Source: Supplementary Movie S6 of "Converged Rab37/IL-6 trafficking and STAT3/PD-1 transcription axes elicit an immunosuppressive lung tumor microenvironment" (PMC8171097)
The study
Rab proteins are small GTPases that regulate vesicle trafficking. The authors use Rab37 knockout mice, macrophage cell lines and patient samples to ask what Rab37 does in tumour-infiltrating immune cells, and whether it has a role in the release of IL-6 by macrophages.

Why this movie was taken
TIRF microscopy selectively shows fluorescent vesicles close to the plasma membrane. Living RAW264.7 mouse macrophage-line cells express wild-type Rab37 together with GFP-tagged IL-6 (green). A companion movie shows empty-vector cells. Single panel; only green is visible, and the legend gives no colour for Rab37, although it lists 491 and 561 nm lasers. The printed clock (h:min:s) runs from 0 to about 45 s. The legend says one image every 3 s, but the file holds many more distinct frames, so the true interval is uncertain. Scale bar 20 µm.

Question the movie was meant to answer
Where is GFP-IL-6 signal seen near the plasma membrane of cells expressing wild-type Rab37, and how, if at all, does it change over time?

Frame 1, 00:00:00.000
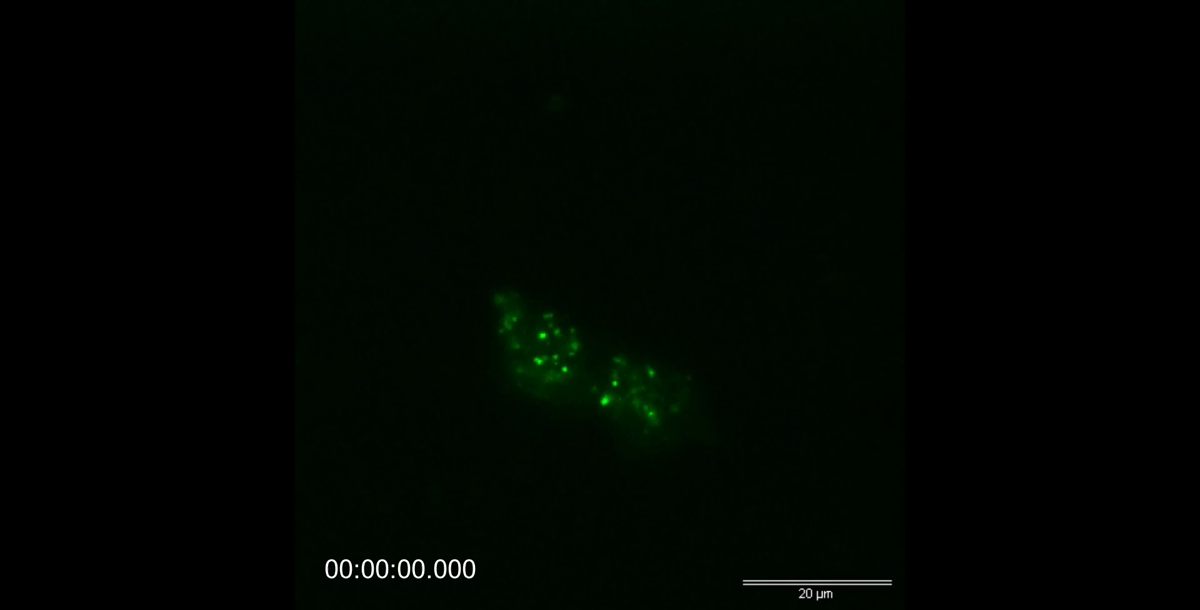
Macrophages release IL-6 through the secretory pathway: the cytokine is made in the ER, passes through the Golgi and, in other work on macrophages, reaches the surface in tubulovesicular carriers and recycling endosomes rather than in stored granules of the mast-cell type. Rab GTPases, when GTP-bound, recruit the motors, tethers and docking factors that bring such carriers to the plasma membrane, where SNAREs fuse them. The experiment asks whether GFP-IL-6 carriers reach the membrane of cells expressing wild-type Rab37, and whether they then move, stay or disappear. TIRF excites only about the last 100–200 nm above the coverslip, so a carrier can vanish by fusing and releasing its cargo, but also by moving back inward or bleaching.

At the start, what are probably two adjacent RAW264.7 cells already hold GFP-IL-6 in a couple of dozen or more separate puncta at their adherent surfaces. The cargo is therefore packaged and near the membrane, scattered across each footprint rather than lined up at the edge. The brightest spots may be larger compartments or clusters of carriers; the dim haze is probably ER, or cargo lying deeper. Rab37 itself is not visible, so its presence on these carriers cannot be judged, and a single frame cannot separate docked from passing vesicles.

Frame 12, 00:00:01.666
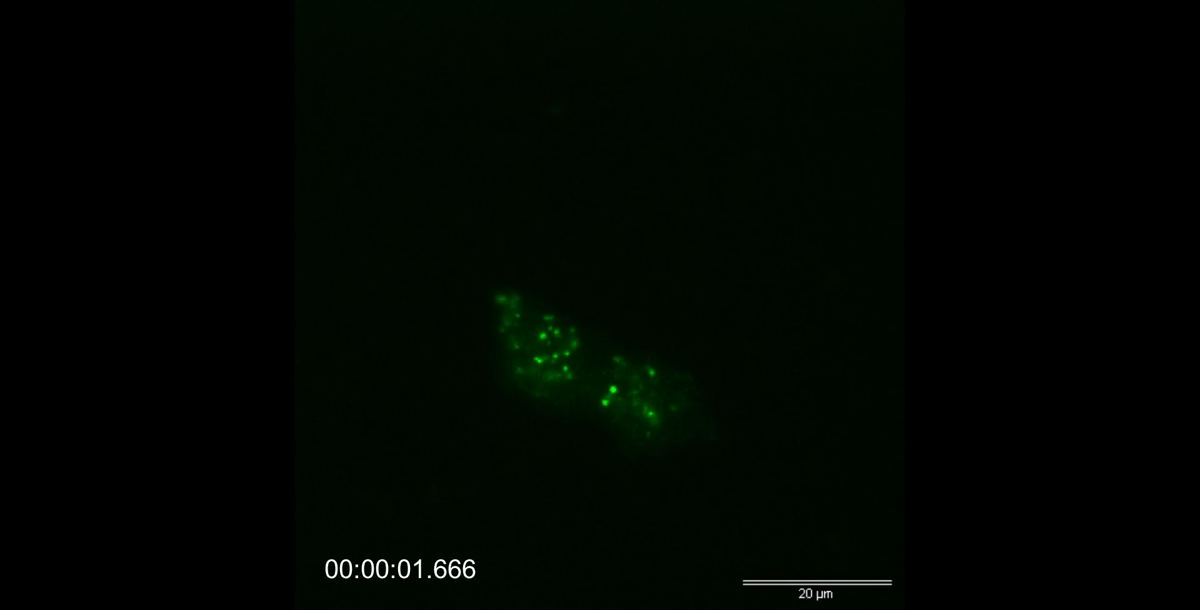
Some IL-6 carriers are being repositioned beneath the membrane while most stay in place. In the second cell, on the side facing its neighbour, one GFP-IL-6 punctum shifts just under 1 µm toward the brightest compartment and grows brighter and larger late in the interval. That compartment becomes smaller and rounder but remains separate. The brightening punctum has probably moved closer to the membrane or gained cargo from another carrier; GFP can also brighten when a fusion pore neutralises an acidic lumen, but no spreading cloud accompanies it, so release is not shown.

In the first cell, most central puncta hold their positions, as expected for carriers that are tethered, docked or confined by cortical actin. Its narrow end is busier: puncta there rearrange and one near the tip brightens, while a few other spots brighten or dim. If the clock is true, the shift averages about 0.5 µm/s, within motor range, but the uncertain frame interval makes that speed provisional.

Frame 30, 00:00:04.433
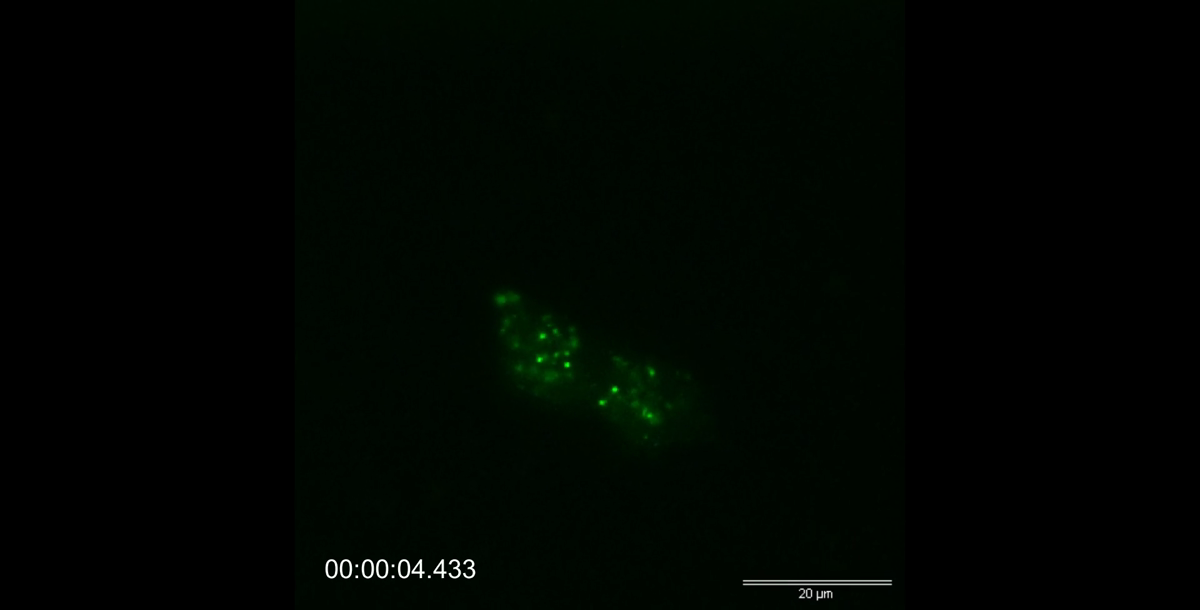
The macrophages keep shuffling IL-6 carriers along the membrane without any clear sign of release. In the second cell, the punctum that had just approached and brightened is now the brightest compartment. It moves about 0.7 µm farther toward the originally bright compartment, now its dimmer partner, then turns back around mid-interval while the partner slips slightly outward, toward the first cell. Their spacing goes from about 2 µm to 1.8 and then 2.5 µm, so the earlier approach did not lead to merging. Such reversals suggest opposing motors or a loose tether rather than firm docking.

In the first cell, one punctum on the side facing its neighbour dims by about a third until 2.9 s, then more than doubles in brightness by the end with a total shift of only about 0.5 µm. Dimming and recovering almost in place fits a tethered carrier that dips away from the membrane and returns, though de-acidification of its lumen or a second carrier joining it could look similar. At the narrow tip, cargo blurs into two broad patches, perhaps clustered or slightly deeper carriers, and a small punctum behind it fades without a spreading cloud, leaving its fate open.

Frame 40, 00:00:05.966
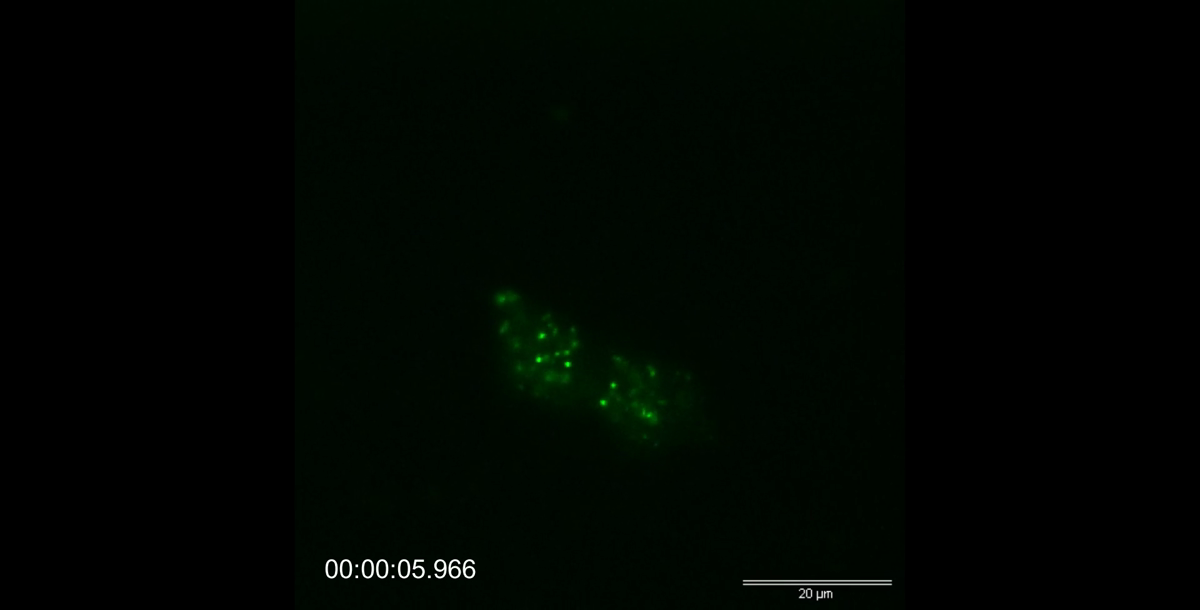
The two macrophages keep most of their IL-6 carriers at the adherent surface, with local repositioning but still no clear release. In the second cell, the brightest compartment drifts about 0.5 µm away from its partner, along the side that faces the first cell, then becomes smaller and dimmer in the last half second. Its partner shifts only about 0.2 µm and keeps about the same brightness. They end about 2.7 µm apart and the partner does not gain signal, so direct transfer is unlikely; probably the dimming carrier tilts or withdraws slightly from the membrane. Partial cargo loss is possible, but no spreading cloud supports it.

In the first cell, the punctum that brightened earlier stays compact, bright and almost fixed. This persistence fits a carrier held near the membrane, and argues against rapid full emptying. Behind the narrow end, two small spots give way to one elongated patch, which could be carriers clustering, fusing with each other or lying too close to resolve.

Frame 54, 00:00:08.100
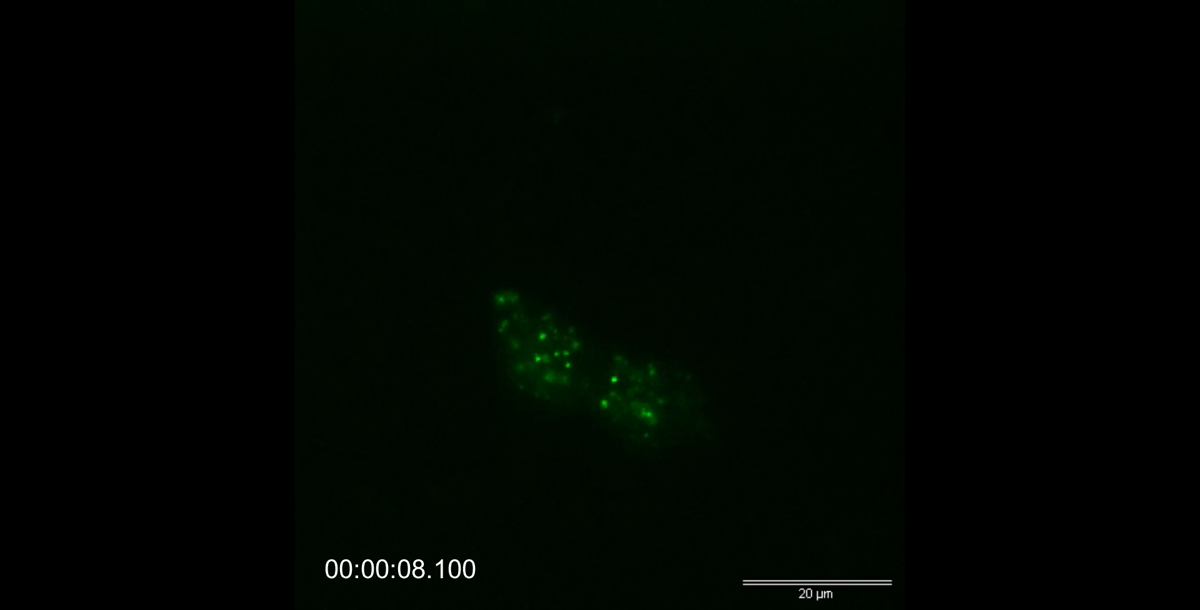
The second macrophage brings its brightest IL-6 compartment back toward the membrane after it had faded. This compartment dims further, stays faint until about 7 s, then recovers to a compact, bright punctum by 7.8 s, having shifted about 0.8 µm away from its partner. The recovery makes permanent cargo loss or bleaching an unlikely explanation for the earlier dimming. The compartment probably moved inward and returned, although a second carrier could have arrived at the same place. Its partner hardly moves and ends softer and dimmer, so the pair is now about 3.5 µm apart.

In the first cell, the steady punctum facing its neighbour dims after about 7.3 s without moving. A tethered carrier that withdraws slightly or leaks cargo through a brief pore could do this, but no spreading cloud supports release. Behind the narrow end, the elongated patch resolves into two spots again, so the earlier merging was more likely close apposition than fusion.

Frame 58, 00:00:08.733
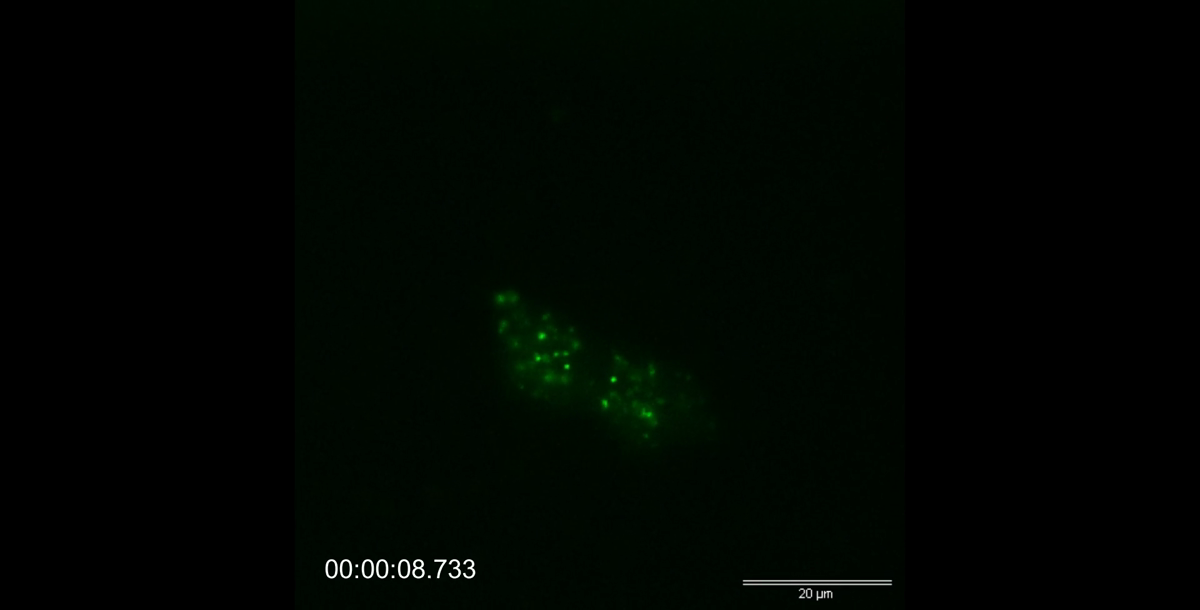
Most IL-6 carriers stay put over this short interval, and the first macrophage brings one dimmed carrier back into strong view. The punctum facing the second cell, which had faded without moving, brightens again over about 0.6 s and stays compact, shifting only about 0.2–0.3 µm. This recovery weakens the idea that it had leaked cargo through a brief pore. More likely, a tethered carrier dips slightly away from the membrane and returns, although a change in its luminal pH or a second carrier arriving could look the same.

In the second cell, the returned bright compartment keeps its place and brightness, so it is probably held near the membrane for now. Its softer partner ends slightly elongated but barely moves, perhaps by tilting or stretching. At the first cell's narrow tip, the two patches of cargo remain separate. No carrier disappears with a spreading cloud, so release is still not shown.

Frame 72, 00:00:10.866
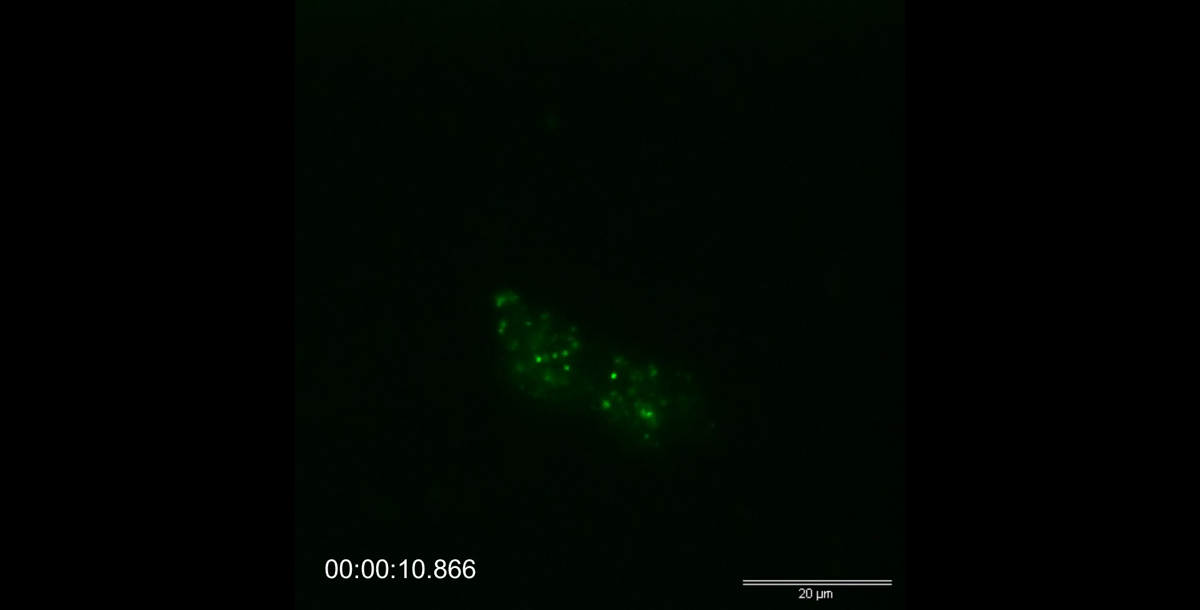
The first macrophage loses one of its brightest IL-6 puncta from the membrane zone, the strongest candidate for release so far. This central carrier, lying toward the narrow end, stays bright until about 9.5 s, then dims and softens almost in place over roughly a second, leaving only haze. Neighbouring puncta persist, so bleaching alone is unlikely. Fusion with cargo loss is possible, but there is no flash or clearly spreading cloud, and the gradual blurring fits withdrawal into the cell equally well. A small spot appears about 2.5 µm away by the end, but no track links it to the lost carrier.

The row of central puncta stays in place, probably tethered, while the carrier facing the second cell dims again, consistent with its earlier fluctuations near the membrane. In the second cell, the bright compartment drifts about 0.5 µm farther from its partner, which softens, and their spacing reaches about 4 µm.

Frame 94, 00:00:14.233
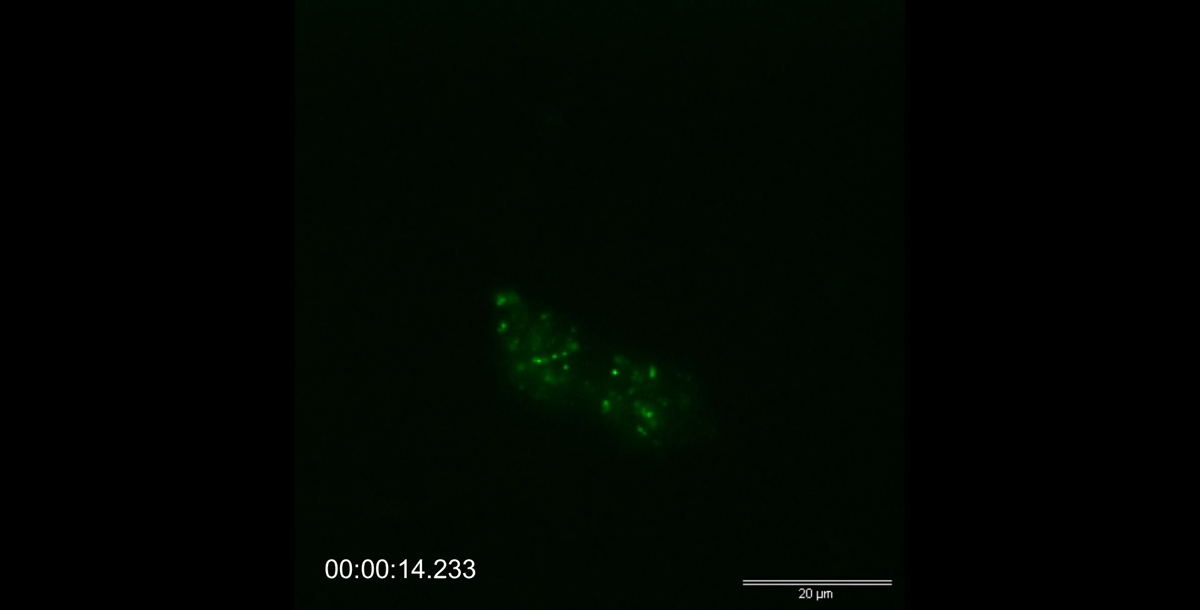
The macrophages are reshaping several IL-6 carriers beneath the membrane, and some look stretched rather than round. At the second cell's far end, a faint spot breaks into weak puncta, and by about 13.6 s one bright punctum stands there. In the next images it moves steadily about 1.4 µm into the cell, reaching its new place by 14.2 s as a streak about 1.2 µm long pointing along its path. This could be a tubular carrier pulled along a microtubule, or a moving vesicle with a second one just behind it. A punctum on that cell's outer side also elongates and brightens, while the bright compartment dims slightly and drifts another 0.5 µm from its partner.

In the first cell, the brightest punctum of the central row dims from about 13 s and extends along the row's axis. The carriers there may therefore share a cytoskeletal track or tubule. The two spots behind the narrow tip blend again, which fits repeated close apposition. A small spot nearby fades by the end, without a spreading cloud, so withdrawal remains as plausible as release.

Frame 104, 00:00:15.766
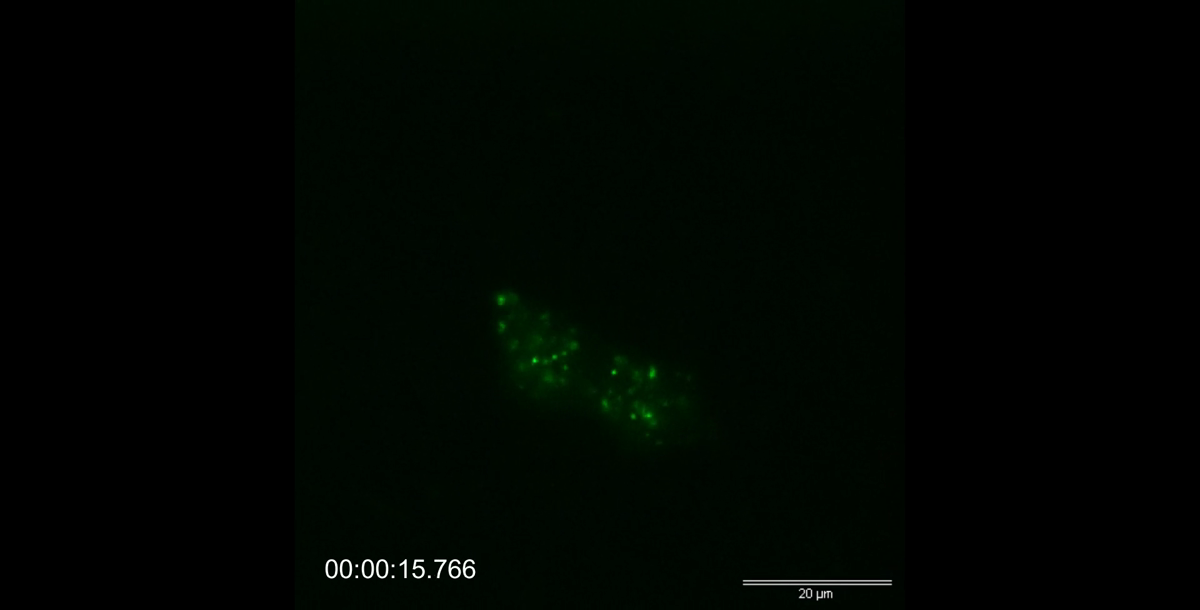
The second macrophage moves an IL-6 carrier inward along its adherent membrane, and the streak at its far end now looks like two carriers, or a tubule that has divided. The streak resolves by 14.5 s into a brighter punctum and a weaker one beside it. The brighter one stays almost still until about 15.2 s, then moves roughly 1.4 µm in 0.6 s toward a group of puncta deeper in the footprint, without merging, while the weaker one stays behind. This pause-then-run motion fits release from a tether onto a microtubule motor; about 2.4 µm/s would be fast for a motor, and rests on two successive images and the uncertain clock.

In the first cell, a punctum shows for only about 0.3 s, at about 15.2 s, less than 1 µm from where the bright central carrier was lost. It may be that carrier touching the membrane zone again, or another one. The stretched punctum of the central row resolves into a compact bright spot and a dim one about 1.5 µm away, favouring separate carriers sharing a track, although tubule fission remains possible. The second cell's partner punctum fades further, without a spreading cloud, so release is still not shown.

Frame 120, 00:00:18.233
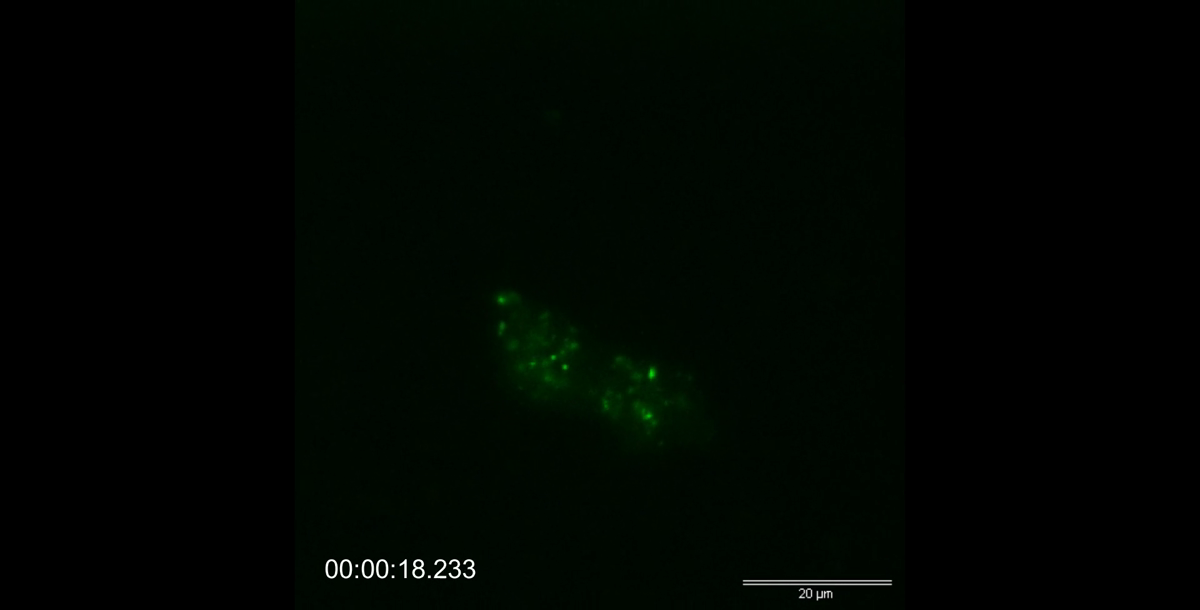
Both macrophages exchange IL-6 carriers at the membrane: some leave the TIRF zone while others become prominent. In the second cell, the bright compartment that had faded and returned earlier dims again from about 15.5 s, pauses at roughly half brightness until about 16.7 s, and is lost by about 17.5 s without moving far. Nearby cargo persists, so uniform bleaching is unlikely. Its earlier return, the stepwise fading and the lack of a flash or spreading cloud fit withdrawal at least as well as release. The carrier that made the inward run advances another 0.5 µm, then fades by 17 s beside the deeper group; it may have joined the group or moved out of range. The elongated outer carrier stays put and brightens by about half, and from about 16.7 s is the brightest structure in either cell.

In the first cell, the row's brightest carrier dims mainly between 16.5 and 17 s, leaving a weak spot within about 0.5 µm. The carrier facing the second cell, just beside the row, more than doubles in brightness almost in place, probably by settling closer to the membrane again, although de-acidification could look similar. Behind the narrow tip, cargo stretches again, consistent with a tubule or closely apposed carriers.

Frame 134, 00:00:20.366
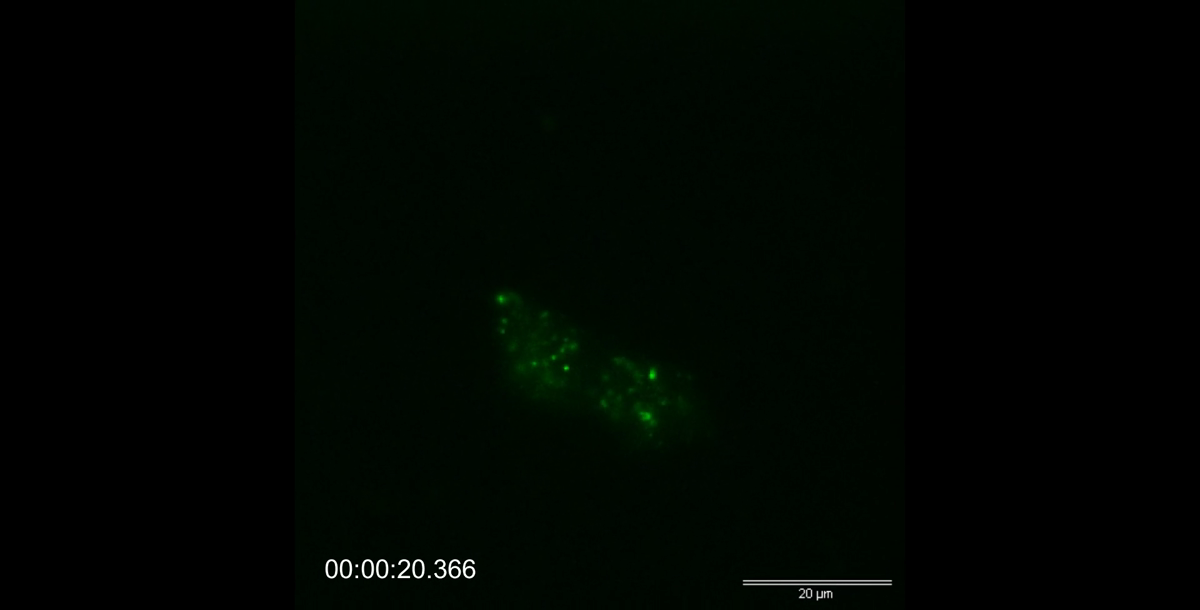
The first macrophage separates the cargo behind its narrow tip again: the elongated patch resolves by about 18.9 s into two spots, which stay about 1.5 µm apart to the end. Repeated joining and parting at this site favours two carriers that meet without lasting fusion, although a tubule that thins between its ends could look the same. The central row keeps its three or four puncta in line, about 1.5 µm apart, as it has for many seconds, though its outermost carrier is now weak; such lasting order suggests a cytoskeletal track or beaded tubule. The carrier beside the row dims at about 19 s and then recovers almost in place, so the steady settling suggested earlier was more likely a fluctuation in depth.

In the second cell, a faint curved line about 4 µm long fills in between the upper facing side and the outer bright carrier, either a tubule or carriers packed along a track. Other cargo facing the first cell loosens into weaker, separate puncta, while the deeper bright group becomes a compact, hooked shape, probably carriers packing together or a bent tubule. The outer elongated carrier hardly moves. No spreading cloud indicates IL-6 release.

